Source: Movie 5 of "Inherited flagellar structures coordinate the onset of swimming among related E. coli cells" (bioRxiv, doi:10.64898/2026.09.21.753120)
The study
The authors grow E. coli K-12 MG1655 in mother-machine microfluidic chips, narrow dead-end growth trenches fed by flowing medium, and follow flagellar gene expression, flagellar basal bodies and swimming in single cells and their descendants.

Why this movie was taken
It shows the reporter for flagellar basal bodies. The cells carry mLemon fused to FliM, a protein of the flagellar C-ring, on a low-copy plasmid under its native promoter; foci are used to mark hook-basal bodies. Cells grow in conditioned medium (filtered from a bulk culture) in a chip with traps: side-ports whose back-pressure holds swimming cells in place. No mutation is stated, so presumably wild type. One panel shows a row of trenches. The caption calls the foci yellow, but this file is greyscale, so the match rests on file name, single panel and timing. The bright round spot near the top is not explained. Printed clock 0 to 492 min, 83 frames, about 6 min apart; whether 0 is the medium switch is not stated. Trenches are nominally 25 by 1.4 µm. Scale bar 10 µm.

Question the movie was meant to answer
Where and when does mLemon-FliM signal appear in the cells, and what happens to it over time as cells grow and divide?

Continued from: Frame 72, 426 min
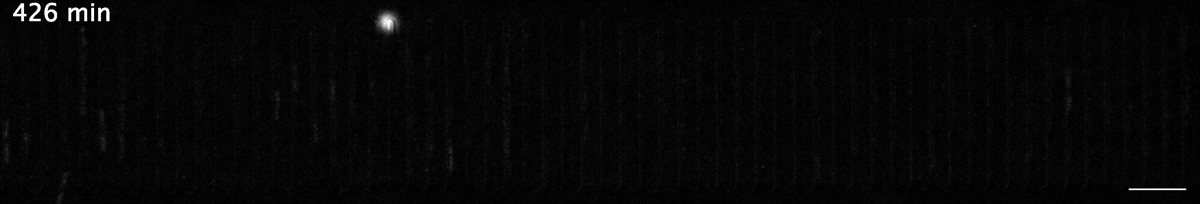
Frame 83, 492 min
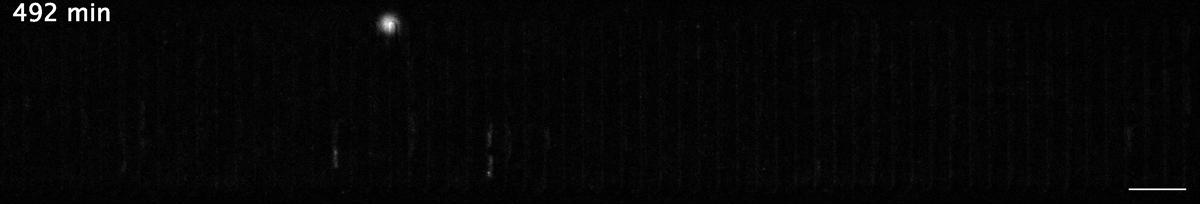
The cells end as they began: a scattered minority expresses FliM, while families that were bright earlier leave or dilute it away. The long stretch early in the row drifts outward and fades by 468 min, and its bright neighbour is nearly lost by 450.

Three trenches before the round spot, a faint lineage brightens, gains a probable C-ring by 438 min and separates into two positive segments by 456. Its last bright cell nears the outlet at 468, lies in it at 474 and is gone by 480, which suits outgrowth. A dim stretch farther inside, probably relatives, then brightens and advances, suggesting renewed fliM expression. Much farther along, another family brightens to about 12 µm, shrinks to one cell by 462 and vanishes by 474. That cell's outer end was still about 5 µm inside, so swimming or flow is likelier than outgrowth, though the latter is not excluded.

Beyond the spot, a newly expressing family forms two similarly bright segments by 480, probably sisters, still growing at 492 with several possible C-rings. Activation thus remains staggered, and division hands FliM to relatives; neither filaments nor rotation was shown.

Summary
E. coli cells in the trenches switch on the flagellar cascade lineage by lineage, and growth, division and exit then redistribute the product. Diffuse mLemon-FliM probably reports newly made protein, and foci probably mark C-rings. At 0 min only a few cells are positive; the brightest reverses direction before leaving, and both early groups are gone by 24 min. Between about 36 and 78 min separate families begin brightening, and at 78–90 min one divides into two positive sisters while foci appear. The strongest family, at a closed end, builds several foci, shifts openward at 120 min with empty space behind it and is gone at 126. Families deeper in their trenches then renew the signal in overlapping waves, at about 138–186, 210–228, 258–324 and 342–360 min. Some are pushed out gradually, some vanish from deep inside, occasionally with the whole trench (126, 234, 414 min), and one stops accumulating FliM by about 300 min and fades. At 492 min a scattered minority is still positive. FliM-positive cells thus turn over while the population stays mixed.

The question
The movie answers this partly. Where and when: FliM signal appears in a minority of lineages at staggered times, both near closed ends and mid-trench, rather than in one synchronous wave (114, 186, 294, 492 min). What happens to it: signal rises during growth when synthesis outpaces dilution (138–162 min), becomes punctate (84–108 min) and passes to both daughters, sometimes about equally (102, 126 min) and sometimes about two to one (270, 288 min). It is then lost through exit (126, 234 min) or thinning by growth (about 318–360 min). The frames do not settle how many C-rings each cell has, which losses were swimming, or how far focus changes mimic fading. Cell outlines, filaments and rotation are not visible.

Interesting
First, one closed-end family's total FliM levels off at about 300–342 min while its lit stretch roughly doubles, and its innermost cells dim from about 318. That is what growth would do after synthesis stops. A spot persists near its innermost pole at 360, perhaps an old C-ring kept by the old-pole cell. I am fairly sure of the dilution, less of the spot. A fliM promoter reporter with segmentation and z-stacks would test it.

Second, cells reverse direction (0–12, 96–108, 204–210 min), and whole trenches empty in one interval, losing the haze of FliM-low cells too (126, 234, 414 min). Swimming or flow could explain this. A trench without any FliM-positive cell also empties by 180 min, so exit alone is not proof of motility. In the companion movie with a constitutive marker, files without visible flagellar expression can also shed their outer part within one frame. The losses are clear, the cause uncertain. Comparing motA and fliC mutants with wild type under a constitutive marker, with faster imaging, would separate them.

Third, relatives often brighten together, yet sisters can be unequal from the start: one pair, nearly equal before separating at 276 min, differs about two-fold by 288 and keeps that ratio to 312 while both go on adding FliM. Activation may be inherited, while the amount each daughter makes or receives varies. I am moderately sure of the difference, less of its cause, because focus could contribute. Lineage correlations of promoter activity, compared with unrelated neighbours, would test it.

